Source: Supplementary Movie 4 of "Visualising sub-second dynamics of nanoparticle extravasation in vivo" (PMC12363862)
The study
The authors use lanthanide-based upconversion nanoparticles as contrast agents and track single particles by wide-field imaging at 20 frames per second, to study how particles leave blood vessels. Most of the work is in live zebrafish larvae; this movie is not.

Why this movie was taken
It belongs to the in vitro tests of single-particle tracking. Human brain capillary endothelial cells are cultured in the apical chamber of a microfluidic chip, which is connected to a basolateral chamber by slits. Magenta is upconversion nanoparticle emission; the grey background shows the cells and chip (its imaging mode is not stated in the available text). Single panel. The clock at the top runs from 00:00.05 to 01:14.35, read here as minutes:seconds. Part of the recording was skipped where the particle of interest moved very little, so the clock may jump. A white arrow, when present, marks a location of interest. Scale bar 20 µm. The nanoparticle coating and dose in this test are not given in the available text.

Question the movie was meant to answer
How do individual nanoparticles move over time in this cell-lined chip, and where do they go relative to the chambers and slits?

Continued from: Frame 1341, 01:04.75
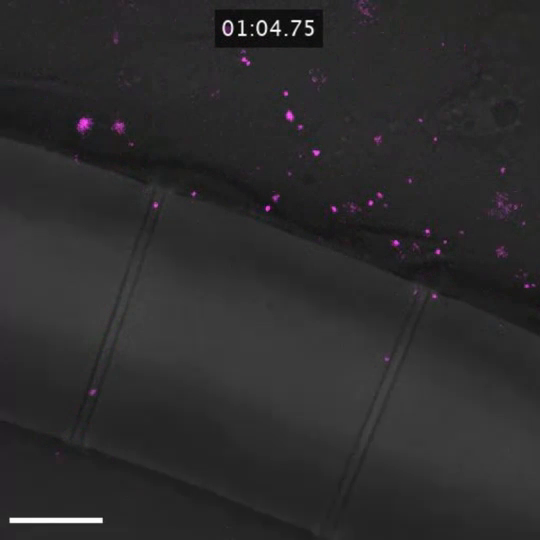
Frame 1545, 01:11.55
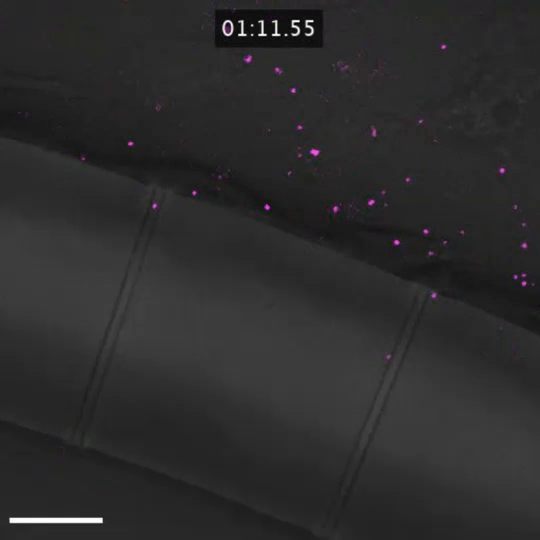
A nanoparticle completes passage through the first slit into the basolateral chamber. The followed particle covers its last 11 µm in about 0.4 s and passes the exit at about 01:05.4. It then appears just outside, along the basolateral face of the wall, where a second particle is visible with it within a second. It was visible almost continuously from release at the mouth, so the 59 µm slit was crossed in about 17.5 s. Brownian motion near 10 µm²/s would typically cover only about 19 µm in that time, so a weak inflow of 2–3 µm/s probably helped, with luck as an alternative for a single particle. This is movement through fluid: in other work, vesicular passage of small gold nanoparticles across brain endothelium was detected within 30 min [PMC7498062]. How the particle first reached the mouth, past or through a cell, was not seen.

Outside the exit, basolateral particles wander in changing directions. At about 01:10.7 one slips roughly 4–5 µm back into the shaft and leaves again within half a second. Traffic at this end therefore runs both ways, as expected for diffusion with little outflow.

The first mouth particle and wall pair remain bound, now for over a minute for the pair. At the second slit, the dim mouth spot fades; the bright one and the shaft spot remain held.

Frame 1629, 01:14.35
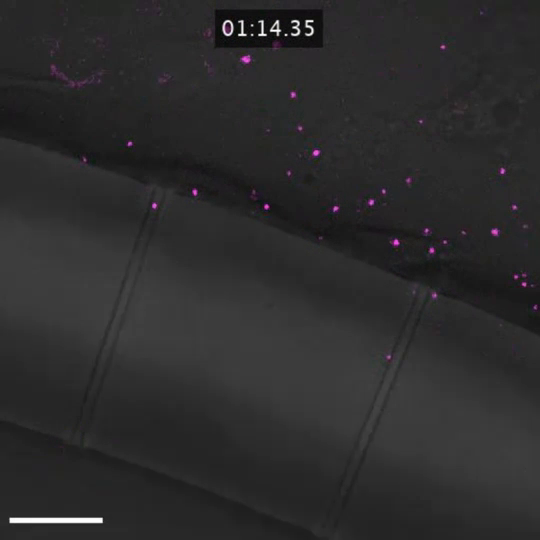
The nanoparticle traffic through the first slit has paused: its shaft and exit show no clear emission, so the crossing is not repeated here. The particle at its mouth and the wall pair stay bound, the pair now for about 74 s.

In the apical chamber, a diffuse particle takes roughly 3–8 µm steps every half second and turns back before disappearing. The slow drift toward the first slit's side is no longer detectable in these 3 s, which fits Brownian motion with the current weakened or stopped. Another particle over the cell-textured area shifts 1–2 µm around one site, suggesting a loose tether. Broad arcs of emission appear briefly near the second slit and later far from it. One seems to have a faint counterpart over the solid wall, so they are probably particles far out of focus rather than cell structures.

At the second slit, the dim mouth spot faintly reappears about 4 µm from the held one, so its disappearance need not have meant release. The shaft spot stays fixed. Overall, most particles near the openings remain restrained. The one passage shows that the first slit itself is open to fluid, but not how particles pass the endothelial cells to reach it.

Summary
Human brain capillary endothelial cells normally restrict passage out of the blood. Here one nanoparticle crosses the first slit from mouth to basolateral chamber. Two populations persist throughout. Bound particles include one just inside the first slit's mouth and two on the wall, each within about 1 µm of its first position after 74 s if identity holds across the cut. Free ones diffuse at roughly 10 µm²/s.

A slow current also carries free apical particles along the chamber toward the first slit's side for most of the movie. It averages about 6 µm/s, rising from about 1 µm/s within 10 µm of the wall to 9–10 µm/s at 30–45 µm, as expected for fluid sheared against a wall. It surged at about 00:36.4–00:36.75 and was not detectable in the last 3 s.

The crossing particle rested at the mouth from at least 00:35.65, moved inward at about 00:43.2, stayed loosely held until 00:47.85, then entered the shaft. It diffused back and forth until about 00:58, advanced with reversals, and left the exit at about 01:05.4. No particle was seen passing along the second slit.

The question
The movie answers this largely. Particles either stay restrained at walls, slit mouths and the cell-textured area, some hopping a few micrometres, or roam the apical fluid by diffusion plus slow drift. One moves from the mouth through the first slit in about 17.5 s (00:47.95–01:05.4), visible almost continuously. Its net advance of 2–3 µm/s exceeds typical diffusion, so weak inflow is probable but not proven. Basolateral particles also enter the exit and leave again (01:01.95–01:03.5 and about 01:10.7–01:11), so traffic there runs both ways. The movie cannot tell whether bound particles were internalised, whether the endothelial layer was continuous, or how the crossing particle first reached the mouth.

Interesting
1. The crossing particle waited at the mouth for at least 12 s, then was released and moved as if in open fluid. The slow step was therefore detachment, not transit of the shaft. Confidence is high for the order of events and low for what held it. Staining VE-cadherin, ZO-1 and claudin-5 at that mouth after tracking, testing with fluorescent dextran, and repeating in a cell-free chip would show whether cells or bare wall did.

2. More than half of the held spots, many of them over the cell-textured area, have a counterpart within about 1.5 µm after 74 s, far more than chance, and one near the second slit crept about 2 µm in seconds. They could be stuck to the cell surface or sitting in endocytic vesicles. I am confident of the restraint, but not of uptake. A membrane or endosome label, an acid wash and 4 °C incubation would separate these.

3. The apical current shows that the chip's fluid is not at rest, so crossing may partly reflect fluid balance rather than endothelial activity. Confidence is high for the apical current and low for flow through the slit. Tracking inert beads with the reservoirs levelled, then deliberately offset, with and without cells, would test this.

